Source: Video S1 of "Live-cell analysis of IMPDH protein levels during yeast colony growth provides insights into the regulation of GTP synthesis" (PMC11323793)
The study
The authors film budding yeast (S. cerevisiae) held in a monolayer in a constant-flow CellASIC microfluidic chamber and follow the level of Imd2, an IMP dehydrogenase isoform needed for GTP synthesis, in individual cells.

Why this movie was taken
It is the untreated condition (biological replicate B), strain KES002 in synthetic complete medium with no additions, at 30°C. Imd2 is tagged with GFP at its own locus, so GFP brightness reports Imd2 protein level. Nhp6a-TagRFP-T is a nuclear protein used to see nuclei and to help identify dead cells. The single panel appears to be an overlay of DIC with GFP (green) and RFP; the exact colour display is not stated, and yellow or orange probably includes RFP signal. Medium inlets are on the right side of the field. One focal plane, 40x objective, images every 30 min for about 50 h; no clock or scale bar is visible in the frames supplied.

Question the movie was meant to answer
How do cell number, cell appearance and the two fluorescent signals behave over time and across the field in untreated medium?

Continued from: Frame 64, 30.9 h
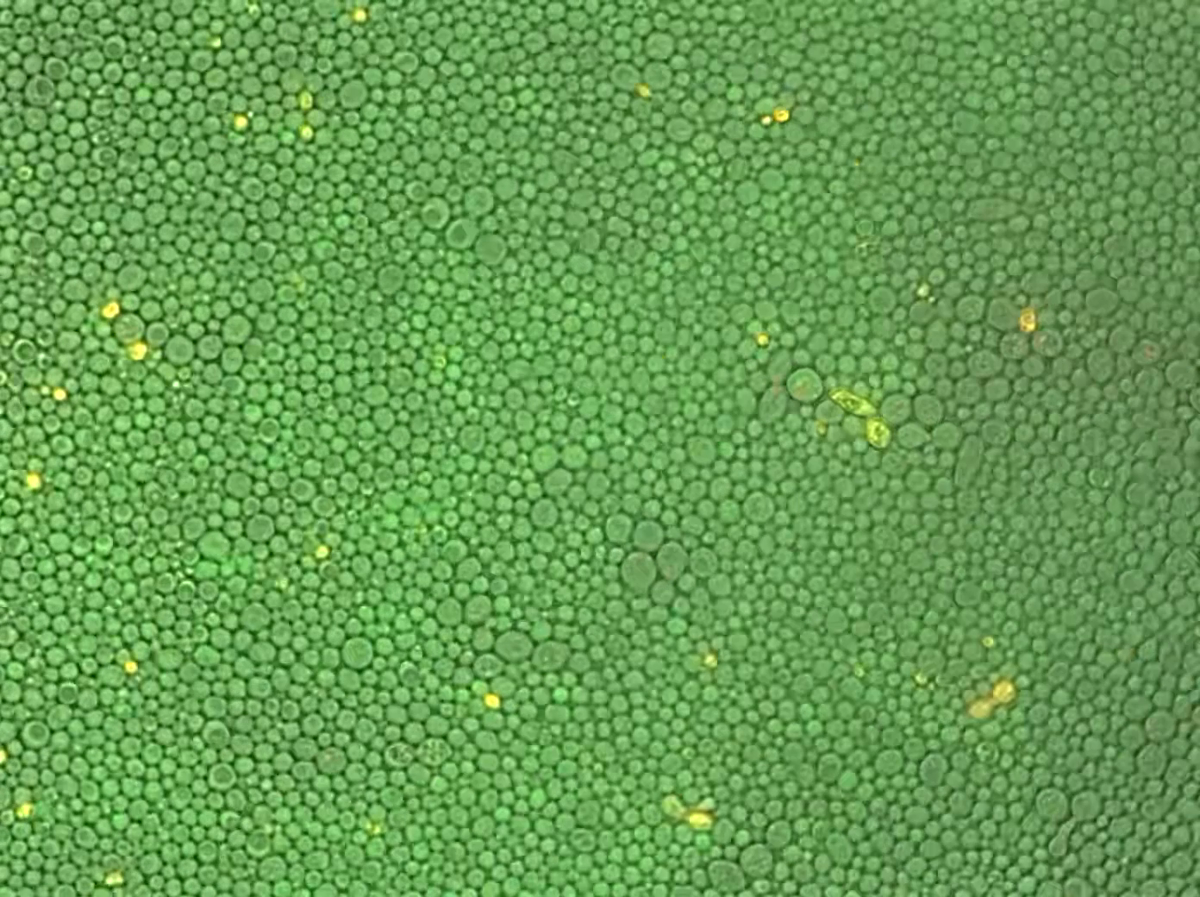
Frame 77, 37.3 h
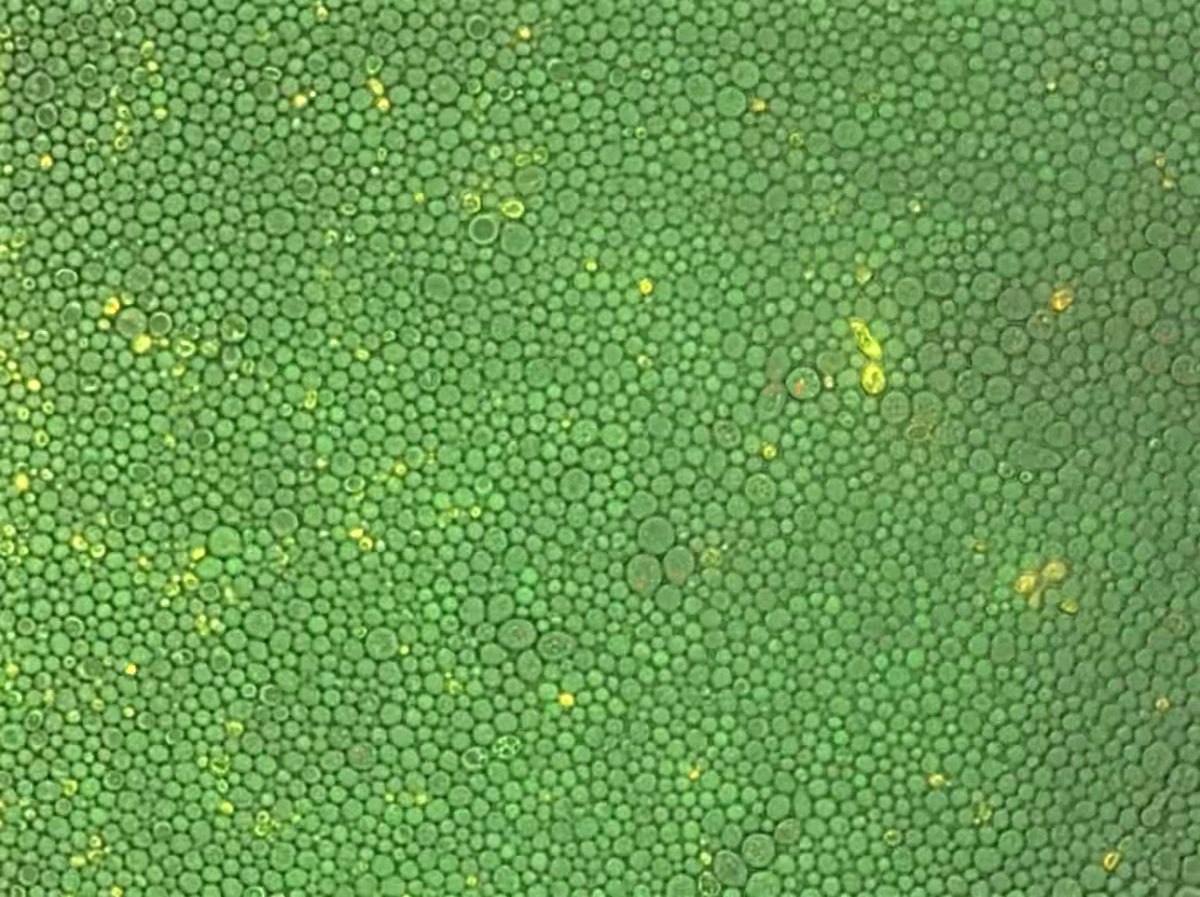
Yeast death is no longer sporadic as growth nearly halts: the sheet shows almost no net stretching from about 32 to 35 h, with slow two-way spreading resuming by 37.3 h. Death concentrates far from the inlets, where small groups of damaged, bright-rimmed cells gather from about 31.4 h and multiply through 37.3 h. Many arise among nearly stationary neighbours, so poor clearance alone does not explain the pattern. Medium reaching them has probably been depleted by upstream cells, though cell age or compression could contribute. A guanine-fed companion culture shows the same far-side deaths, so lack of guanine is unlikely to be the cause. Two large cells in the upper layer gain pale rims by 34.3 h and combined signal by about 36.3 h, again indicating damage first.

The inlet side still yields in bursts. One bright pair rushes out by 32.8 h, when a patch of cells has been lost near the inlets. The sheet refills most of it within half an hour, too fast for division, and another dying group jumps toward the supply by 34.3 h. The dead elongated pair pivots beside a stationary large cell, suggesting that shrinkage loosened its clamp.

Imd2-GFP in intact far-side cells has declined modestly from its peak, yet stays above the inlet side. The duller look there also comes from a spreading longer-wavelength signal, either Nhp6a-TagRFP-T or autofluorescence. Cells that have almost stopped growing may need less GTP.

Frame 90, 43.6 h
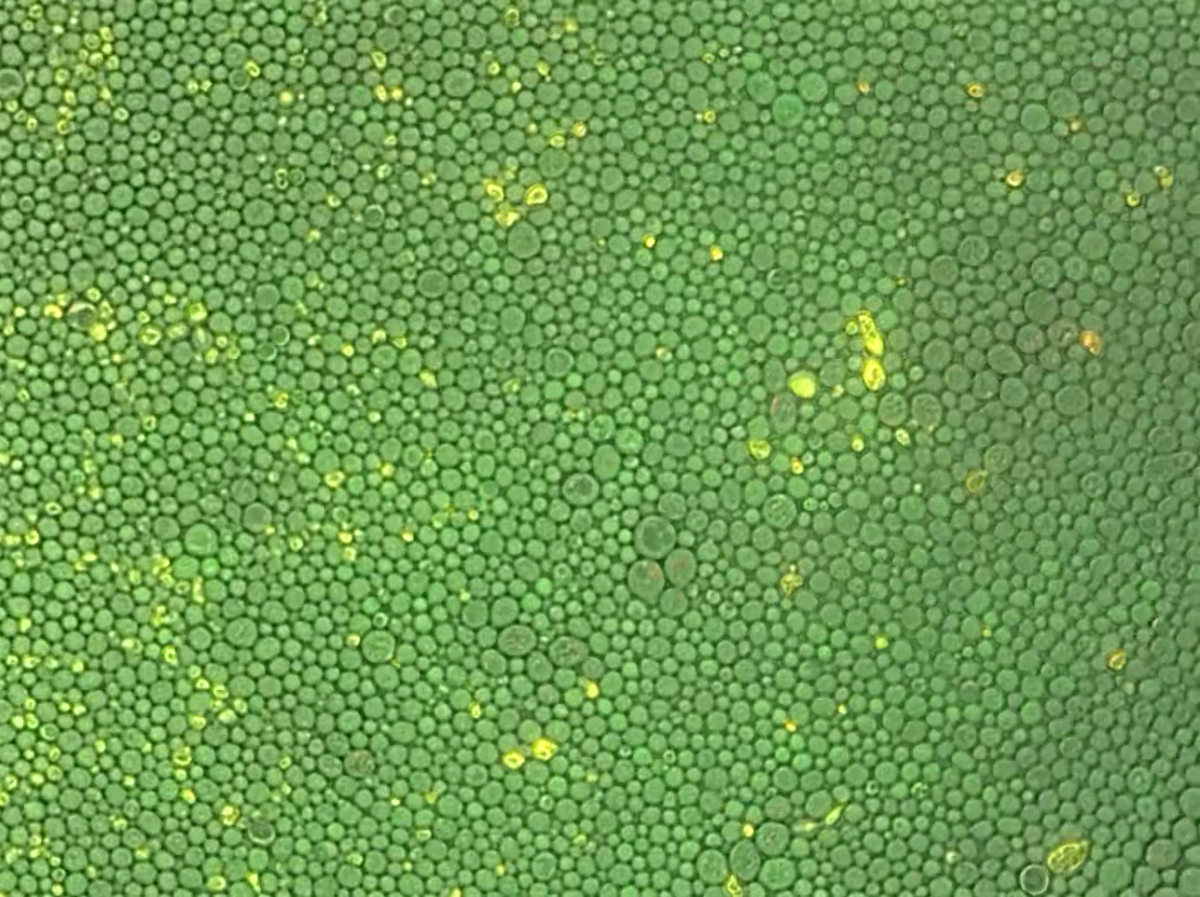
The yeast sheet is again expanding steadily in both directions at about 2% per hour, while individual cells keep dying inside it. Bright cells furthest from the inlets drift two or three cell widths outward, those nearer the clamped large cells barely shift, and cells beyond them move toward the supply and leave. The earlier outward stall was therefore temporary. Survivors are probably still dividing slowly, so any nutrient depletion is incomplete, although enlarging cells could add to the spread.

Bright dying cells roughly double during this interval. Deaths remain most concentrated on the far side, but large cells elsewhere die too. The pale-rimmed cell in the upper layer shrinks between about 39.2 and 40.2 h and gains combined signal from 40.7 h, some five hours after its rim appeared, whereas a pale-rimmed pair lower down brightens by 40.2 h. Beside the dead elongated pair, a large clamped cell already looks granular by 37.7 h, then fills almost evenly with signal between 40.2 and 40.7 h. Its contents probably mixed as internal membranes failed; selective Imd2 induction is unlikely, though the overlay cannot exclude it.

Imd2-GFP shows no new general rise in intact cells. On the far side it remains below its earlier peak but above the inlet side, while the longer-wavelength signal keeps growing.

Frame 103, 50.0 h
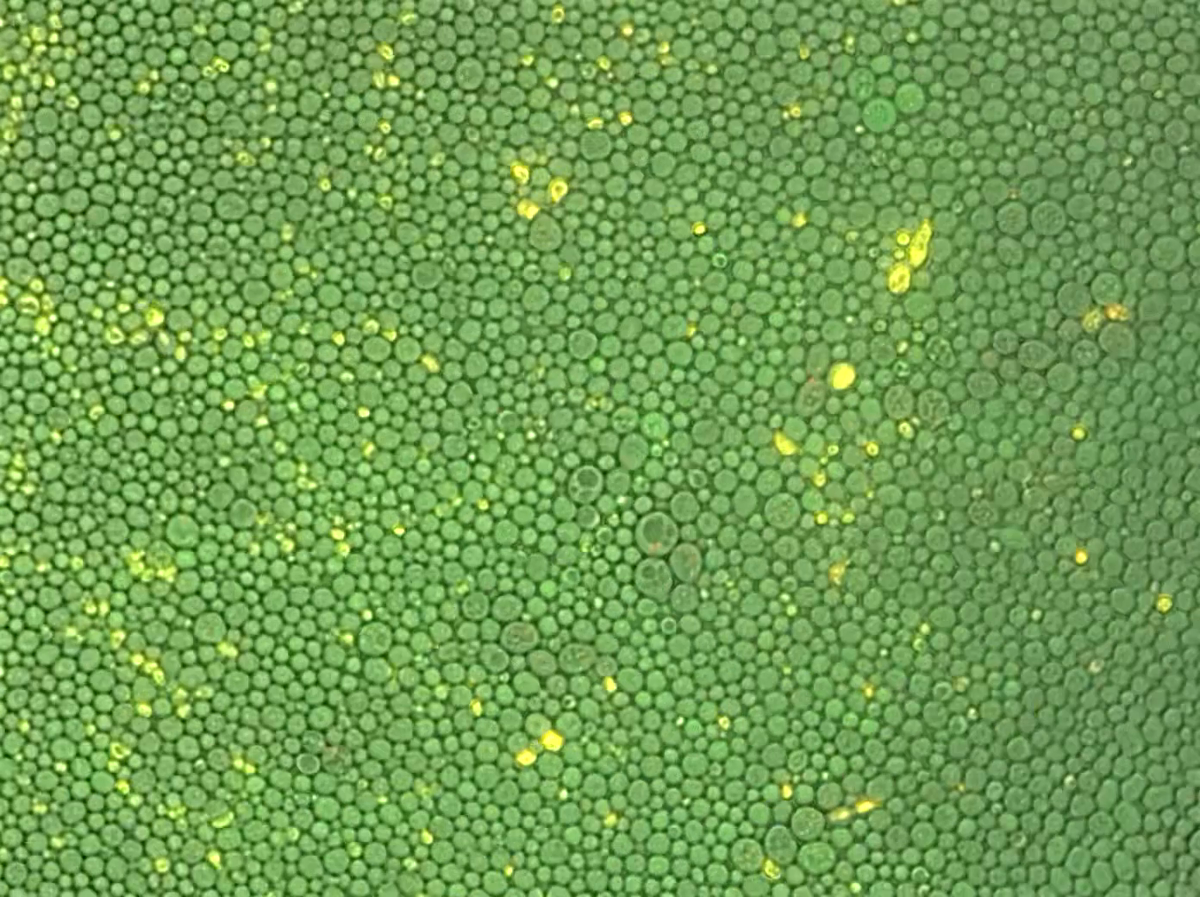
The yeast sheet ends the movie still expanding in both directions at about 2% per hour, so enough cells probably continue dividing to offset death. Part of that spread may be enlargement, because the field holds no more cells than before. Dying cells far from the inlets drift about two cell widths outward, while the bright trio further in creeps toward the supply. Near the inlets a dying pair moves slowly until 45.6 h, then rushes sideways and out of view by 48.0 h, another jam-and-release. The dead elongated pair pulls away from its large pale neighbours, which barely shift, supporting release of its clamp.

The number of bright dying cells levels off, with clearance and new deaths roughly balanced. Deaths now also gather around the clamped group: several small cells there brighten from about 45 h. Near the inlets, a granular cell stays dim from 47.1 to 49.0 h, then brightens, again showing damage first. The evenly filled large cell intensifies in combined signal, favouring death over Imd2 induction.

Imd2-GFP stays below its peak in intact far-side cells but above both the inlet side and the guanine-fed culture, so the induction fades only partly. In the upper layer, one large rounded cell stays distinctly brighter than its neighbours without obvious Nhp6a-TagRFP-T. It could hold more Imd2, but thickness or early damage could explain it.

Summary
Yeast make GTP through IMP dehydrogenase, and from other work low guanine nucleotides induce Imd2, so Imd2-GFP should report whether crowding strains GTP supply. About fifteen small groups of founders (0 h) budded into clusters by 6.4 h, while flow swept some progeny away. A dense sheet advanced from the inlet side, covering about four-fifths of the field by 14.2 h and all of it by 18.1 h. Dying cells served as landmarks: they moved apart along the flow axis, indicating interior growth that pushed cells off both sides, sometimes in abrupt slips. Stretching slowed from about 17% per hour (18 to 20 h) to almost nothing (32 to 35 h), then held near 2%. Imd2-GFP rose in intact cells from about 15 h, most strongly away from the inlets, reached a high plateau near 22 to 24.5 h and later declined partly. A guanine-fed companion culture showed no such rise, so it probably reflects guanine nucleotide supply. Death was sporadic at first, then from about 31 to 33 h concentrated far from the inlets; by 50 h it also gathered around the clamped large cells. Shape damage often preceded bright combined signal.

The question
Largely answered. Cell number rises from scattered groups (0 h) to a full field (18.1 h); afterwards export hides the true growth rate, but landmark motion shows strong slowing. Most cells stay smooth, while damaged and enlarged cells accumulate (37.3 and 50.0 h), with damage densest far from the inlets. Imd2-GFP is low in isolated founders. The step up on joining the sheet (12.7 h) is mostly neighbouring glow, since guanine-fed cells show it too. The later rise is not: by 24.5 h far-side cells stand about 60% further above background than cells near the inlets. It then falls modestly (37.3 h) but not to the guanine-fed level (50.0 h). Nhp6a-TagRFP-T rarely resolves nuclei; a diffuse longer-wavelength signal grows late, and intense combined signal mainly marks dying cells, where autofluorescence may contribute. The overlay gives relative brightness, not protein amounts; separate, background-corrected channels are needed.

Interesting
First, Imd2 rises while cells are still multiplying, peaks as growth slows and stays lowest nearest fresh medium (18.1 and 24.5 h). Upstream cells may strip purines, leaving downstream cells to make more GTP, and slower growth may later reduce demand. I am confident of the pattern, less of the cause. Reversing the flow, adding guanine at 18 h and measuring nucleotides would test this.

Second, death clusters far from the inlets (37.3 and 50.0 h). The guanine-fed culture shows it too, so guanine shortage is unlikely; local depletion of other nutrients, waste, compression or cell age remain. Changing the flow rate and adding a viability dye would help separate these.

Third, some cells become very large or elongated, stay put while neighbours move past, and later die, as the elongated pair did by 30.9 h. This could reflect a cell-cycle or polarity defect, age or ploidy, with clamping under the ceiling favouring their retention. I am fairly sure of the behaviour. Lineage tracking, DNA content, bud-scar staining and a taller chamber would test these ideas.

